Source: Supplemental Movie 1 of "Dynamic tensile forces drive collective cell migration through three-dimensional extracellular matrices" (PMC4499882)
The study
The authors mould small mammary epithelial tissues of defined shape inside type I collagen gels, add the growth factor HGF, and study the mechanics of collective migration into the surrounding matrix.

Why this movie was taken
It is the basic description of one engineered tissue and its matrix, with no inhibitor mentioned. The cells (EpH4 mouse mammary epithelial cells, according to the methods) carry LifeAct-GFP, an F-actin label (green). Fluorescent 1-µm polystyrene beads (white) are embedded in the collagen as position markers for the gel. Single panel, spinning-disk confocal. The movie covers 24 h; the methods give one stack every 2 h, starting about 24 h after fabrication and HGF addition. The printed clock runs from 0 to 14 s, which does not match this and is probably a software frame count. Scale bar 50 µm. The orange-to-white colour bar is not explained.

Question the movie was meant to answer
How do the tissue's shape and the positions of the surrounding beads change over time, if at all, and how do the two relate in space and time?

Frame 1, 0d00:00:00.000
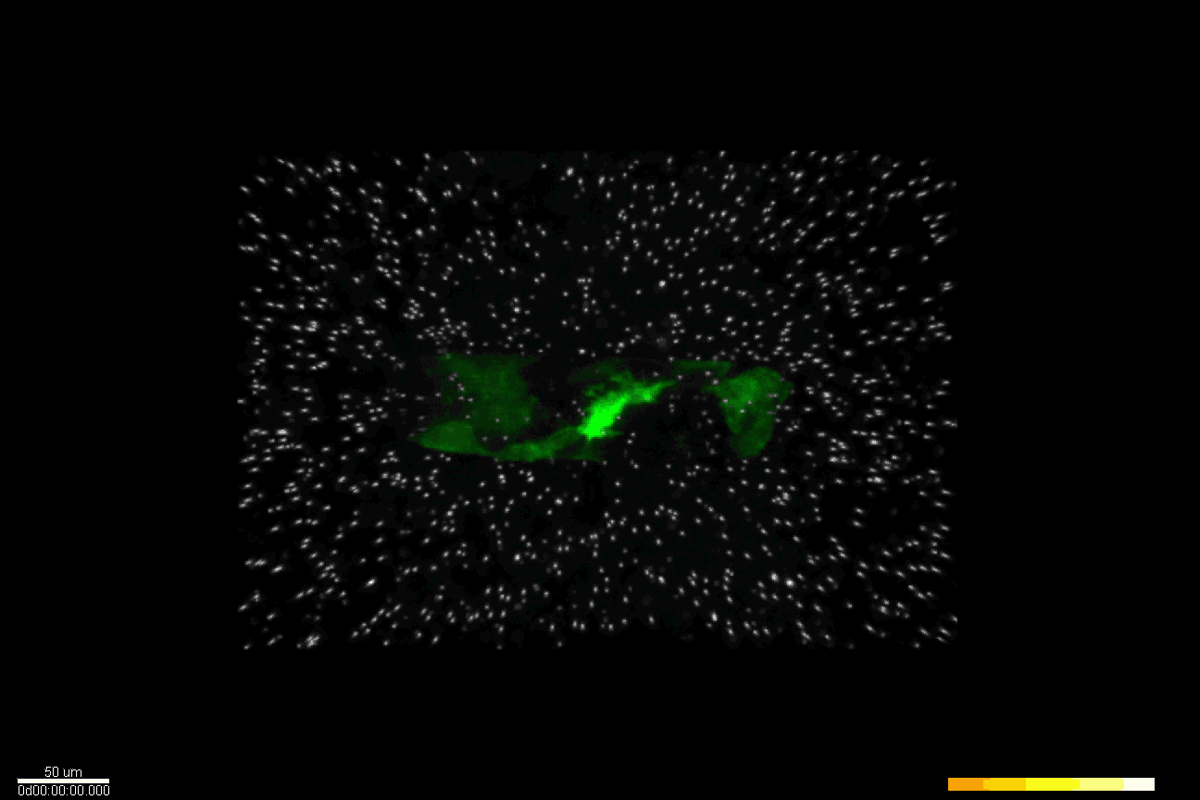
The system is a small mammary epithelial tissue enclosed in fibrous type I collagen. Its EpH4 cells adhere to one another through cadherin junctions and to the matrix through integrins. In epithelia like this, HGF acts through the Met receptor to promote motility: actin polymerisation extends leading cells into the gel, while actomyosin contraction pulls on collagen fibres through adhesions. Fibres pulled this way should carry nearby beads toward the cells, whereas pushing would drive beads away. The movie can therefore test whether the tissue changes shape and whether the matrix moves before, with or after it.

About a day into HGF exposure, the tissue is still a compact, elongated body roughly 200 µm long and 50 µm wide, with no long multicellular strand reaching into the gel. One cell at an end tapers to a point, possibly an early protrusion. LifeAct is patchy: one central cell is very bright, others are dim, and the dark gaps between them probably hold unlabelled or weakly expressing cells, so brightness probably reflects reporter level as much as F-actin. Beads surround the tissue on all sides. Their streaks toward the field's edges probably come from the 3D rendering, and a single frame cannot reveal whether the collagen is already strained.

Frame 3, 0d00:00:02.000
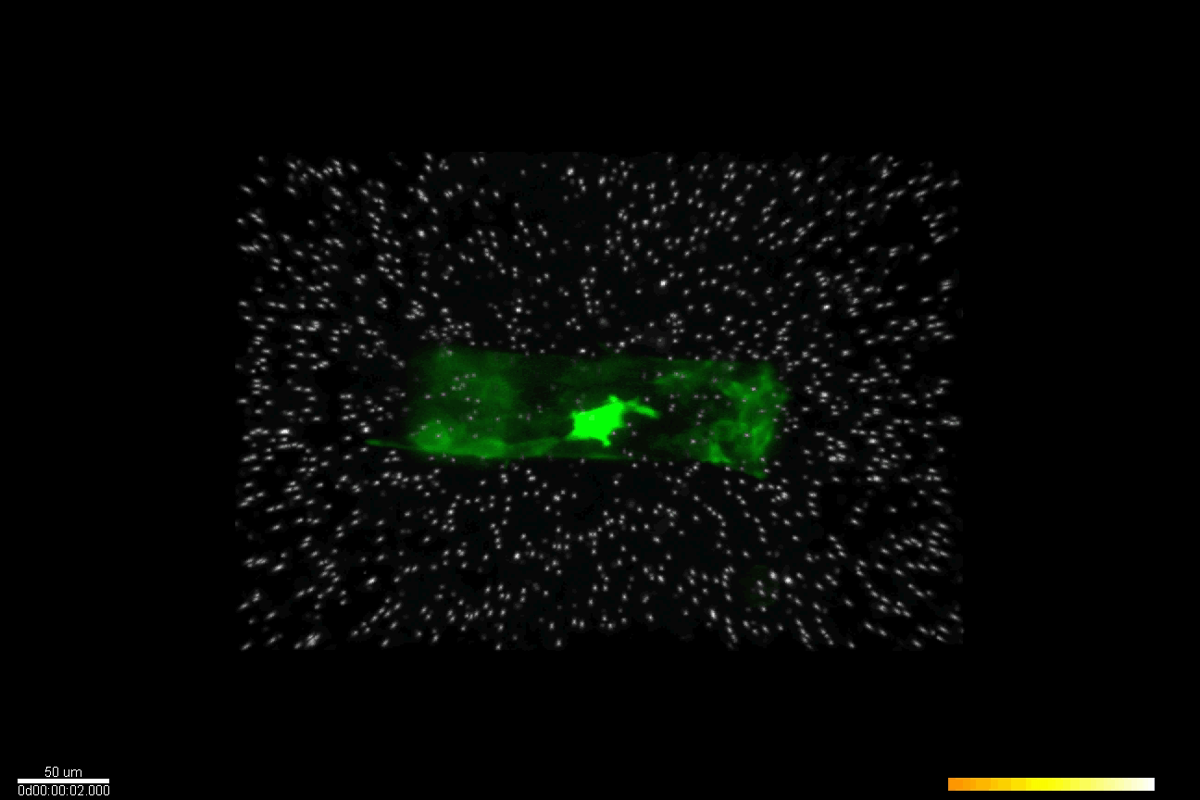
The tissue has begun to invade at one end and, over the same interval, it draws its matrix inward. Over two recorded steps, roughly 4 h if each is one stack, the cell that tapered to a point extends a thin LifeAct-positive process about 23 µm into the collagen, most of it already out by clock 1. The opposite end sharpens at one corner but sends out no comparable process. Actin polymerisation probably drives the extension, with integrins gripping fibres along it.

Beads just beyond the two ends approach each other by about 2 µm, in two similar steps, whereas beads at the same distance apart but far from the flanks approach by only about 0.8 µm. Both ends contribute about equally, so the matrix is pulled even where no long process has formed; beads along the flanks close in less. Inward motion fits actomyosin contraction acting through adhesions, although myosin is not imaged. Pulling and protrusion thus appear together at this time resolution, and strain present before imaging remains unknown.

The very bright central cell shortens, then becomes star-shaped with a new side arm, so cells within the tissue are also remodelling their actin. LifeAct rises through much of the former dark gaps, which therefore held at least some weakly labelled cells; rising reporter expression or cell rearrangement could explain the change.

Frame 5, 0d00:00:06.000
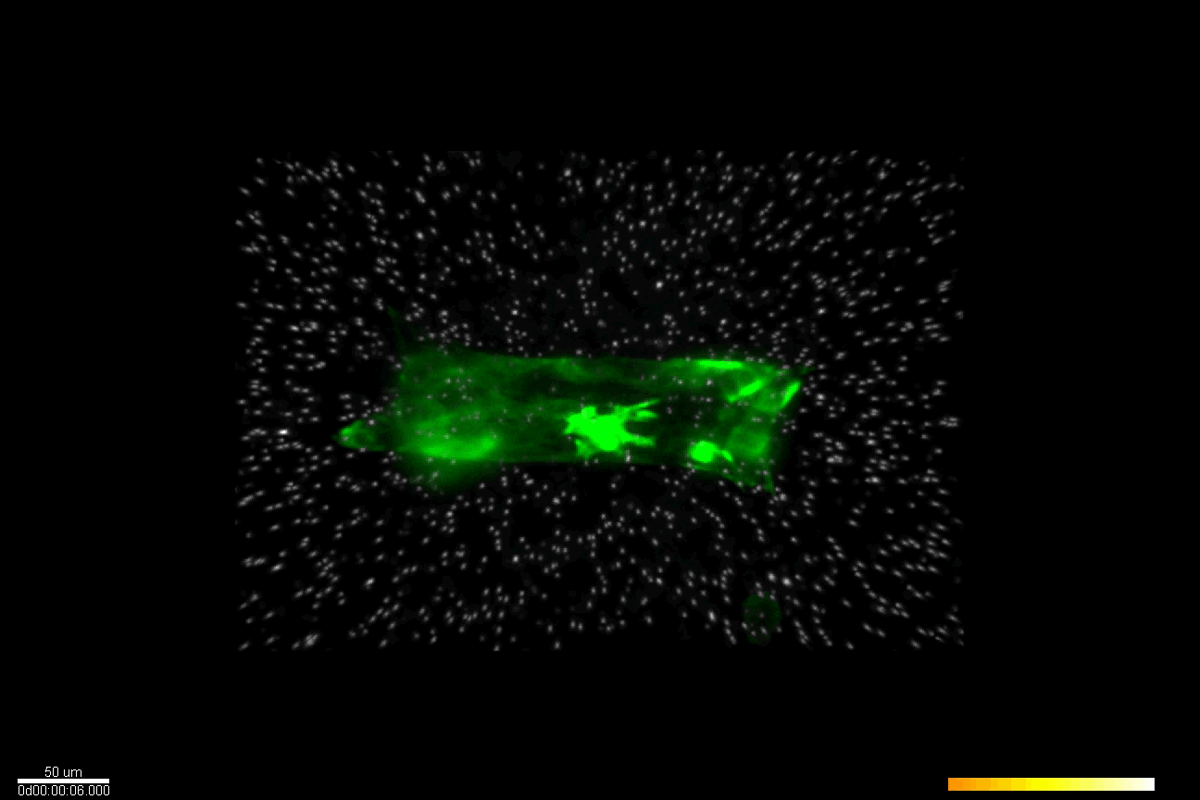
The tissue now invades from its ends and keeps pulling the collagen there. Over four clock steps, perhaps 8 h, the first thin process becomes a broader, lobed LifeAct-positive tip about 17 µm farther out. The leading cell has probably followed its protrusion by moving its body into the gel. At the same end, the tissue bulges at one corner and later sends a fine, roughly 25 µm spike from the other; both corners at the opposite end also draw out into points. The long sides hold their line. HGF reaches all surfaces, so this bias probably reflects geometry: in similar engineered mammary tissues, stress from contraction is highest at the ends (PMC3720598).

Beads beside the leading tip are drawn about 1.5 µm toward the tissue, the largest matrix movement of the interval, whereas distant beads move mainly with the field. Beads beyond the two ends approach each other by a further 0.6 µm or so, more slowly per step than at the start. The matrix is thus pulled where the leading cell advances, as expected if its adhesions grip fibres and haul them back, and no bead there is pushed ahead of the tip.

The bright central cell forks into several arms, and a second cell near the opposite end becomes very bright, so actin remodelling or reporter expression also changes inside.

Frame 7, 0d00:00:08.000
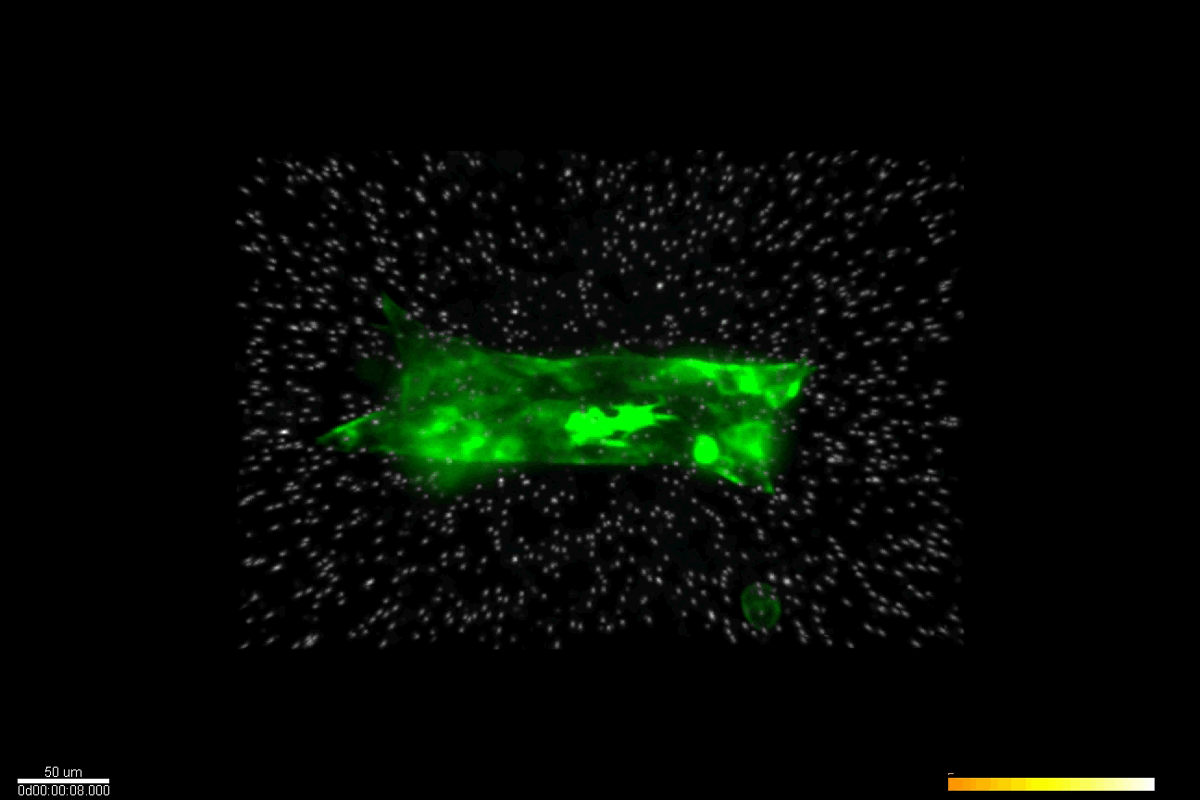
The tissue keeps invading mainly from the end that started first, apparently by alternating extension and thickening. The lobed tip narrows to a point and advances about 9 µm, while the fine spike at the neighbouring corner lengthens by a similar amount and thickens into a LifeAct-rich wedge. A cell body or broader protrusion has probably filled that spike. Corners at the opposite end scarcely advance, although LifeAct brightens there, and the long sides remain smooth.

The pull continues but is small. Beads beyond the two ends approach each other by about another 0.5 µm relative to distant beads, and those beside the leading tip shift about 0.6 µm toward the tissue, only just above the scatter among distant bead groups. Beads ahead of the tip are not pushed away. Invasion therefore proceeds here with modest new displacement of a matrix that has already been drawn in.

Inside, the bright central cell draws out along the tissue's long axis, whereas the second bright cell loses its short tail and becomes round. Rounding could mean mitosis or detachment, but no division is visible. A separate cell or small cluster in the gel first appears as two lobes joined at a bright spot, then as one rounded body with a clearer cortical actin rim; it rearranges its actin without sending out a comparable protrusion.

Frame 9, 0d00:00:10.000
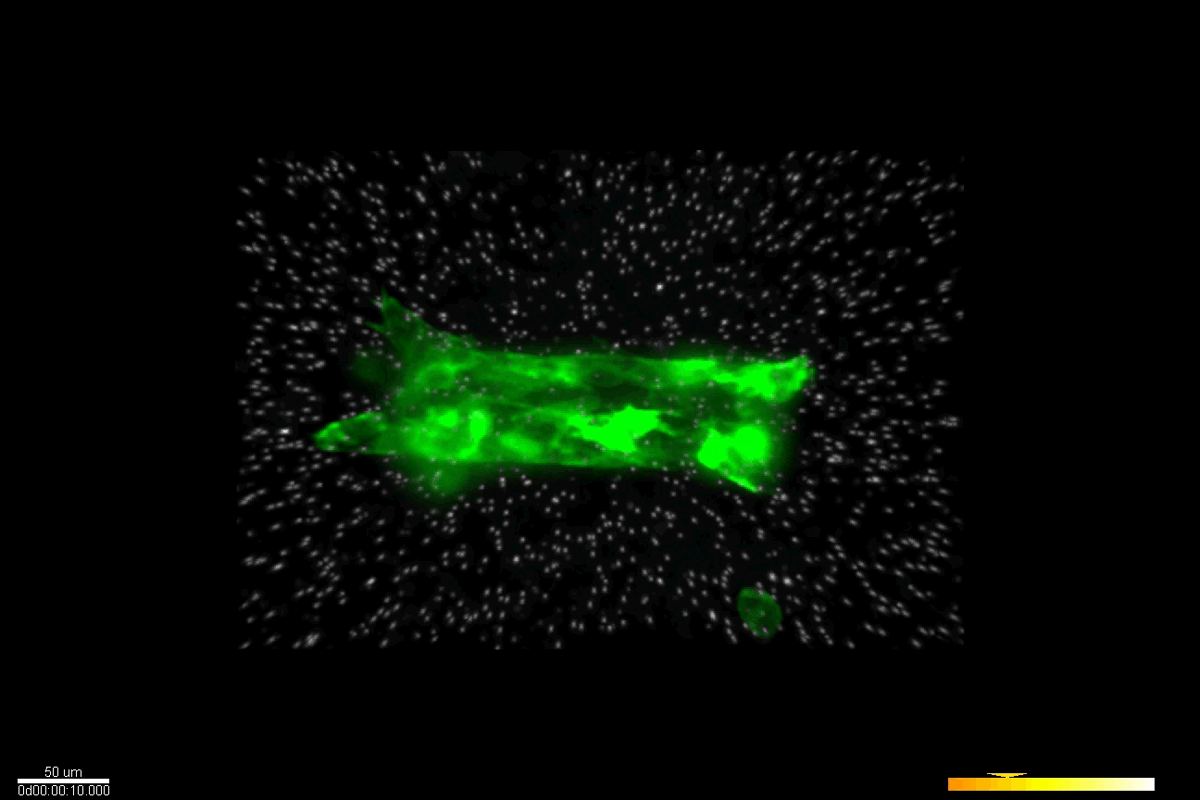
The tissue gains almost no length over this interval, roughly 4 h if each step is one stack. The leading tip advances only about 3 µm but changes from a narrow point to a blunt lobe with an actin-rich rim. This fits a cell body filling its protrusion, the thickening phase of the proposed cycle. The neighbouring wedge forks into short spikes, perhaps probing different fibre paths, without clear net advance. Between these two outgrowths a blurred, rounded one brightens, probably at another depth.

At the opposite end, the bright spike at the lower corner fades early in the interval, although a dim trace still reaches about as far. A neighbouring LifeAct-rich edge lengthens along the flank toward that corner by about 9 µm. The cells there probably exchange roles rather than the tissue withdrawing. The other corner blunts.

Inside, the rounded bright cell becomes angular and merges visually with a brightening neighbour. Re-spreading makes permanent detachment less likely, but no division is resolved. The central bright cell becomes more compact.

Beads beyond the two ends stop approaching each other just as the tissue stops lengthening; only local movements of about half a micrometre remain, including a slight outward shift beside the wedge that could be pushing or local release. The earlier inward displacement is kept, so the matrix stays drawn in while the tip thickens.

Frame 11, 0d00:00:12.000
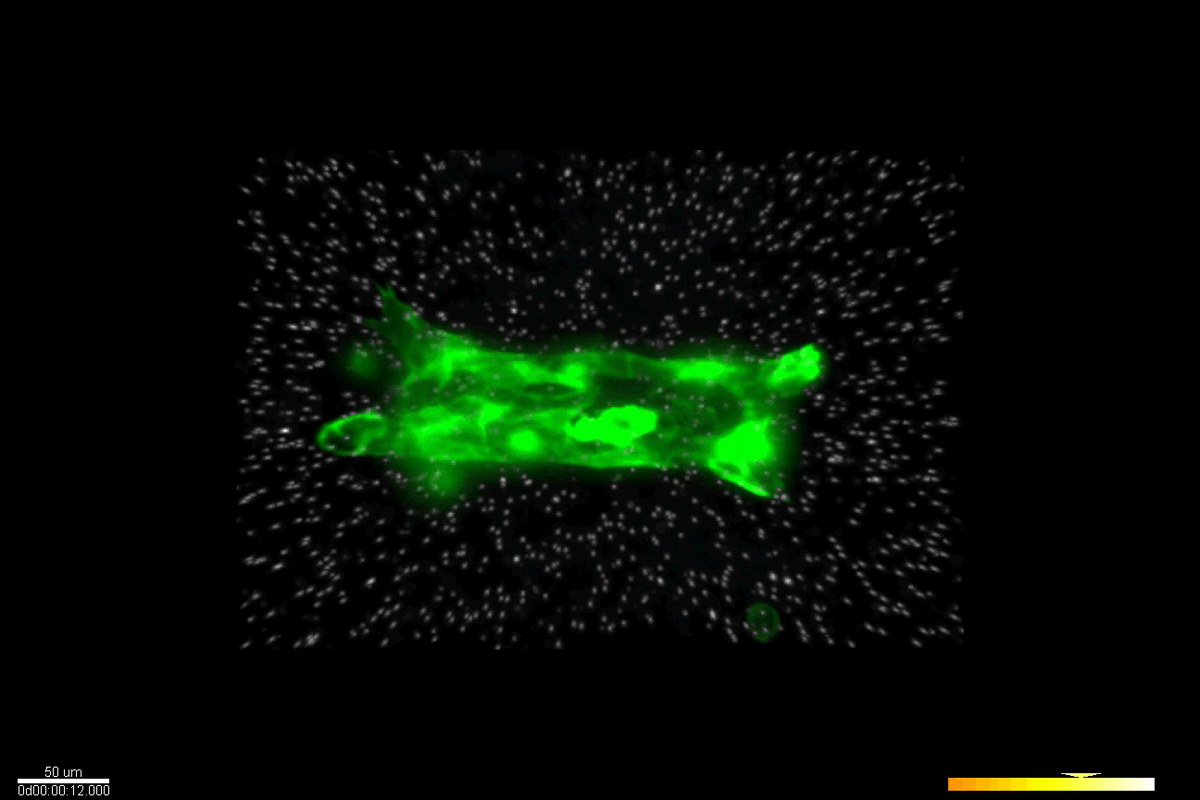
The opposite end now resumes invasion while the first-invading tip reaches forward and falls back. The upper corner at the opposite end advances about 6 µm: its bright cell first stretches obliquely outward, then thickens into a blunt lobe, leaving a dimmer zone between it and the tissue. This suggests that the cell body followed its protrusion, as at the first tip, probably while still attached to followers. At the lower corner, the LifeAct-rich edge advances roughly 10 µm early in the interval and takes over the place of the spike that had faded, supporting an exchange of leading cells there.

The first tip extends about 4 µm, then retracts about 6 µm as it rounds into an oval with a clear F-actin rim around a dark interior. Adhesion at its front probably failed or contraction exceeded protrusion, while the rim strengthens the idea that a cell body now occupies it. The central bright cell withdraws its arms and becomes smoother.

The isolated cell or cluster first divides its signal between a bright cap and a dim body, then shrinks by about 40% in visible area and dims, through rounding, rearrangement or movement in depth.

Beads just beyond both ends show no net shift, neither following the advancing corner nor springing back when the first tip retracts. These movements therefore occur within a matrix held at its earlier inward displacement, whether by continuing tension or by lasting fibre rearrangement.

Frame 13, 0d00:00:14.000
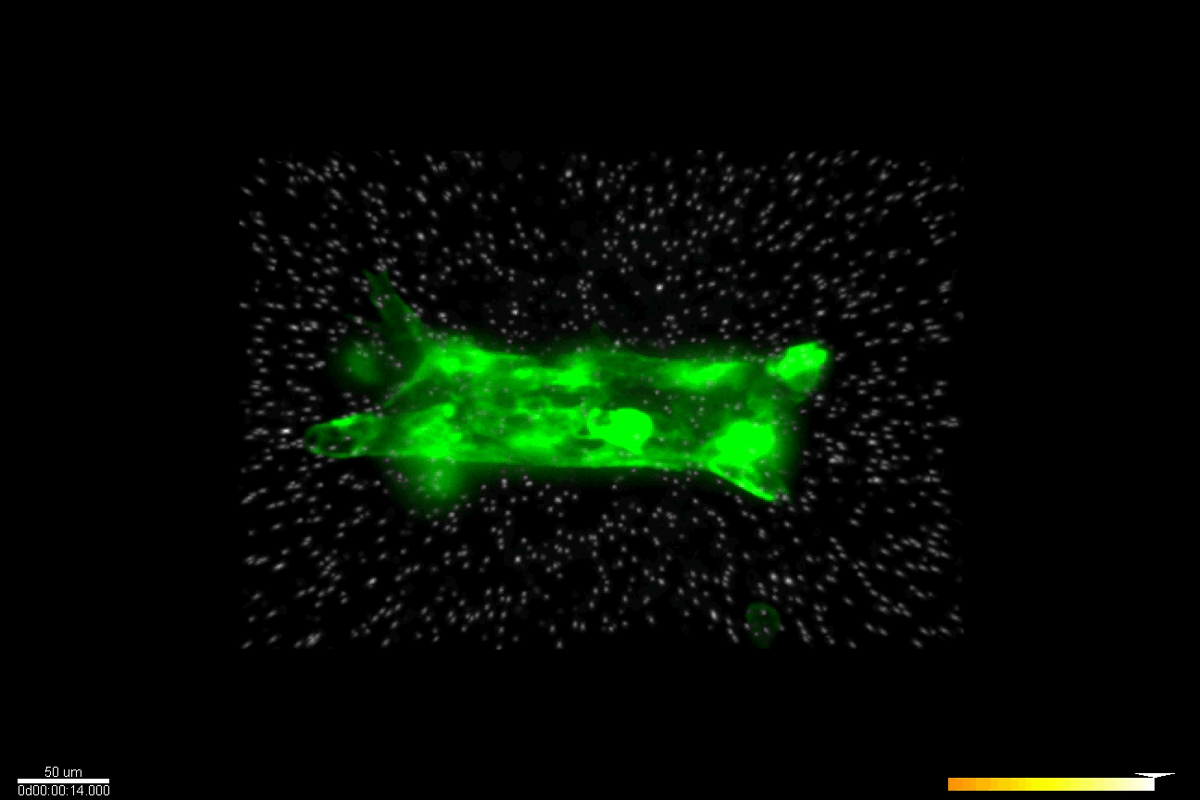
The first-invading end extends again after its retraction, but its leading tip only regains the farthest point it had already reached at clock 11. The tip first narrows to a point, then broadens into a lobe about 7 µm farther out, again fitting protrusion followed by cell-body filling. The neighbouring wedge extends about 11 µm but becomes thinner, dimmer and forked, as if a cell is stretching away while a slender base keeps it attached. The opposite corners gain 2 µm or less. Tip to tip, the tissue now spans nearly 290 µm, against roughly 210 µm at the start, while its flanks stay mostly smooth.

Inside, the central bright cell retracts its elongated side and rounds up, leaving a thin curled arm; no division is seen.

The leading tip closes to about 10 µm from a bead that holds its place, arguing against appreciable pushing. Beads beyond the two ends stay drawn in, about 2.4 µm closer together than at the start after allowing for distant beads, and nearly all of that had happened by clock 8. Renewed tip extension thus adds no further measurable pull. Tension established before imaging, and movement in depth, would still escape this view.

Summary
HGF makes mammary epithelial cells motile. Leading cells are known to extend actin-rich protrusions, grip collagen through integrins and pull, while junctions keep followers attached. Here a compact tissue, roughly 210 by 55 µm at clock 0, invades mainly from its ends and draws the matrix there inward. By clock 2 a thin process leaves one end while beads beyond both ends move toward the tissue. By 6 the process is a lobed tip, with a spike at the neighbouring corner. The tip narrows and advances by 8, blunts by 10, reaches forward at 11, falls back about 6 µm by 12 and regains that ground by 14. At the opposite end one corner's spike fades while a neighbouring actin-rich edge takes its place, and the other corner advances between 10 and 12. At 14 the tissue spans nearly 290 µm, with about 70% of the gain at the first-invading end, and its flanks hold their line. LifeAct brightens overall, so initially dim cells may make early growth look larger. The clock is not calibrated and skips 3 and 4; with 2-h stacks, each unit would be roughly 2 h.

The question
Both change, and they change together. The tissue elongates from its ends while its flanks stay put. Beads just beyond the two ends approach each other, relative to distant beads, by about 0.6 µm at clock 1, 1.2 µm at 2, 1.8 µm at 5 and 2.4 µm at 8, then stay within about 0.2 µm of that to 14. Tip advance follows a similar course: about 23 µm by 2, 35 µm by 5, 49 µm by 8 and only 57 µm by 14. The largest displacement, over 3 µm, is beside the leading tip and points back toward the tissue; flank and distant beads move less. The matrix is therefore pulled rather than pushed where the tissue invades, as contractile traction predicts, and in related engineered tissues stress is highest at the ends (PMC3720598). In the study's second movie, the few trackable beads ahead of one cohort also shift back by about 1.5 µm. Pull and protrusion start within the same step, so their order and causal link are not resolved. Bead movement reports strain, not force; motion in depth and tension built before imaging would be missed without 3D tracking, a relaxed-gel reference and contractility inhibitors.

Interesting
1. The leading tip alternates between a narrow point (8) and a broad, actin-rimmed lobe (12), and retracts between 11 and 12 without nearby beads springing back. The collagen may have been rearranged permanently: in human mammary organoids, back-and-forth cell motion generates enough tension for plastic collagen reorganisation (PMC8115695). I am moderately sure of the alternation but unsure of the cause. Relaxing the cells with a myosin inhibitor and watching for bead recoil would separate lasting rearrangement from held tension.

2. Beads are drawn in about equally at both ends early on, yet one end gains several outgrowths, including blurred ones that brighten between 8 and 14 and probably lie at another depth. Pull alone may not decide which end invades most; local fibre alignment or early leader-cell selection could add bias. The asymmetry is clear, but in one tissue it could be chance. Many replicates, with fibre imaging before invasion, would test it.

3. An isolated cell or cluster in the gel keeps a cortical actin rim, rearranges and then shrinks between 10 and 12, with no obvious invasive protrusion, although HGF is presumably present there too. Invasion may require tissue size, geometry or tension. Confidence is low, because it could be dying or partly out of view. Viability staining and moulded tissues of graded size would test this.

